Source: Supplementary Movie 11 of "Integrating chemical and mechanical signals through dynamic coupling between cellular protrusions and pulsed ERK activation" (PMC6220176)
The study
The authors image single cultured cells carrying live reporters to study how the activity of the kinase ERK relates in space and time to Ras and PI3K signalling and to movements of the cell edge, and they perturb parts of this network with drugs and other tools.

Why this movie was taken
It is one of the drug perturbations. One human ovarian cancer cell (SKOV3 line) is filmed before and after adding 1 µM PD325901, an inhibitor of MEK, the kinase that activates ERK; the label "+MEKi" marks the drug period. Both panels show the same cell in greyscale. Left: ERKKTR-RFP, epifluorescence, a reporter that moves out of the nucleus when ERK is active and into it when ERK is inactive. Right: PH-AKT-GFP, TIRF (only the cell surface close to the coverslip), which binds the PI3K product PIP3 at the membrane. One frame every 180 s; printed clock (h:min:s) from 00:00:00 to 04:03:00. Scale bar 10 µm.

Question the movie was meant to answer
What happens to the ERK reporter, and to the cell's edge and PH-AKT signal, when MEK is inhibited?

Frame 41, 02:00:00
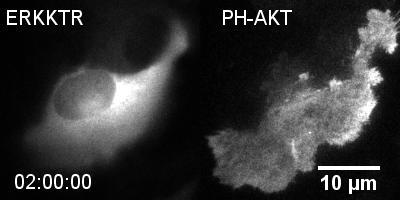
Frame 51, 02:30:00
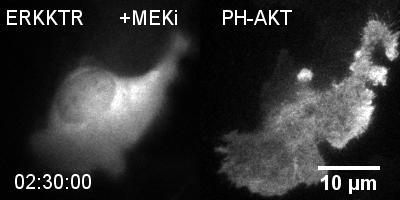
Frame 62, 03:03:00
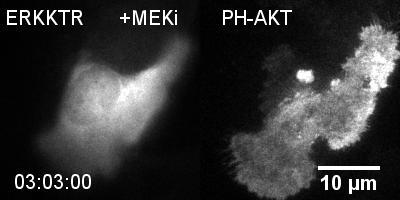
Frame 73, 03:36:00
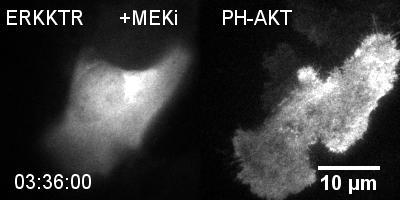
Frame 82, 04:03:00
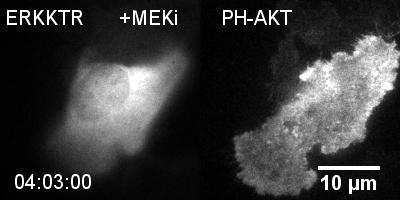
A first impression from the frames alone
A thin PH-AKT line builds along a still edge before that edge advances. Seen: a thin PH-AKT line appears from about 02:50 and brightens between 03:03 and 03:15 while the margin is almost still. It becomes a broad band by 03:24 as the edge starts to move, and the edge gains about 3 µm by 03:36. Inference: PIP3 may prime the edge and actin spreading follow once a threshold or adhesion is reached. A membrane fold settling into the TIRF field would also brighten before it spreads, so the lead could be geometric. It occurs with ERK output low, so such priming would not need high ERK activity.

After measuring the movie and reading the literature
Glowing line beneath cell does not foretell advance
In one filmed cell, a thin line of a sensor for the lipid PIP3 lit up at the rim of the cell's contact with the glass, but that stretch of rim did not advance; a neighbouring stretch did, at about the time a broad bright patch spread sideways into it.

This movie has no membrane or actin marker and one frame per 3 min, so the cause of the brightening cannot be tested. What can be tested is whether the line and the advance belong together. In this one cell and one event, they mostly do not.

The line is real. A ridge score along it rises from 6.9±1.6 to 16 at frame 58, falls, and reaches 22-23 at frames 65-66: two episodes, not one build-up. Overlay shows it at the rim of contact with the glass, about 4 µm inside the epifluorescence outline. The arm of the cell argues against a panel shift explaining this, without excluding a small one.

The rim carrying the line did not advance: 0 of 4 bins, net -0.2 to -0.6 µm, apart from a passing 1 µm bulge at its right end. The neighbouring gap did: 4 of 4 bins, 3.5-4.5 µm. Across the movie, 1 of 15 line events was followed by over 1 µm of gain, and that one coincides with the advance. Against a clean split, the ridge score also rose moderately in the gap, and rank correlation over eight bins says nothing (rho 0.26, p 0.53).

A broad bright patch starts near the line's right end around frame 65 and spreads right at about 0.40 µm/min. In the gap, PH-AKT leads the edge by one frame in 1 of 4 bins, and in none clearly when measured inside the old rim. Around the perimeter PH-AKT shows no lead, with weak correlations that could have shown a planted one in idealised noise.

Inference: the patch is probably PIP3, since attached area brightens about 1.5-fold and the paper shows PH flashes without Lyn change. But 28% of its pixels are clipped at the peak, it rises again at the end, and it resembles an earlier rise near drug addition. The line is more likely folded membrane, untested. The cell outline over part of the gap moved less than the contact rim, so some advance may be contact filling beneath existing cell.

The paper reports continued protrusion under MEK inhibitor with pERK nearly abolished and pAKT kept (Fig. 4i,j, Supplementary Fig. 6g). Spreading PIP3 waves linked to protrusion are known (PMC6413885). What is left is a single example, and that protrusion does not need high ERK is already the paper's conclusion.

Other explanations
A. PIP3 primes a still edge that then advances (first reader), about 0.1. FOR: line precedes the neighbouring advance by 8-10 frames; its right end bulges about 1 µm; ridge score rises somewhat in the gap too. AGAINST: 0 of 4 line bins advanced; 1 of 15 line events followed by gain; PH leads in 1 of 4 gap bins by one frame in one window and in none clearly in the other.
B. Geometry alone for line and patch, about 0.3 for the patch. FOR: no Lyn channel; at px 54-60 the epi half-maximum outline moves about 1-2 µm while the TIRF rim moves about 4-5 µm, so much of the advance may be contact filling under cell already overhead; edge gain before interior brightening at px 60. AGAINST: brightening about 1.5-fold in already-attached area.
C. Drug-induced behaviour, about 0.05. AGAINST: bright thin lines before drug, and the px 30-42 rise at f44-46, around drug addition.
D. Imaging artefact, about 0.05. Saturation 1.3-1.8% of the panel; 28% in px 30-42 at f69, which clips peak height but hardly onset.
E. Panel misalignment makes the overhang, about 0.1. FOR: lower-right edge differs by 2.0-2.6 µm between panels. AGAINST: in the arm, TIRF reaches beyond epi on both sides at several positions, fitting thin lamella rather than shift.

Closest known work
Nearest opened: PMC6220176 (source; passages, Fig. 4, Supplementary Figs 3 and 6): same cell type and drug, PH-AKT on protrusions and internal flashes; does not describe this line or sideways spread. PMC6413885 (opened, selected passages; Miao et al. 2019): PIP3-type cortical waves at the basal surface linked to protrusions, some expanding to the cell edge; Dictyostelium, with actin probes. Abstracts only: PMC6432713 (excitable Ras before PIP3), PMC8479871 and PMC11079865 (PIP3 waves pinned and guided by curvature), all Dictyostelium. Left as new: one example of a sideways-spreading PH-AKT patch at a filling gap in a MEK-inhibited SKOV3 cell, next to a line that did not advance.

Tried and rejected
Whole-perimeter cross-correlation of PH with edge velocity: best r 0.15 before drug, 0.11 in MEKi (PH 1-2 frames after), 0.16 in Movie 3 (PH 3 frames after). A planted 2-frame lead of strength 0.15 in white noise was recovered in 199 of 200 runs on the main MEKi period, but real noise is correlated, so this is supporting only. The Movie 2 lobe was unusable: raw PH is negative at all lags as the lobe grows. Rank correlation across 8 bins was uninformative. Epi edge by fixed threshold failed over most of the margin and by steepest gradient was unstable. TIRF edge at px 30-42 is confused by a separate bright spot, so it was left out of edge counts. A Lyn or actin test of the line cannot be run here.

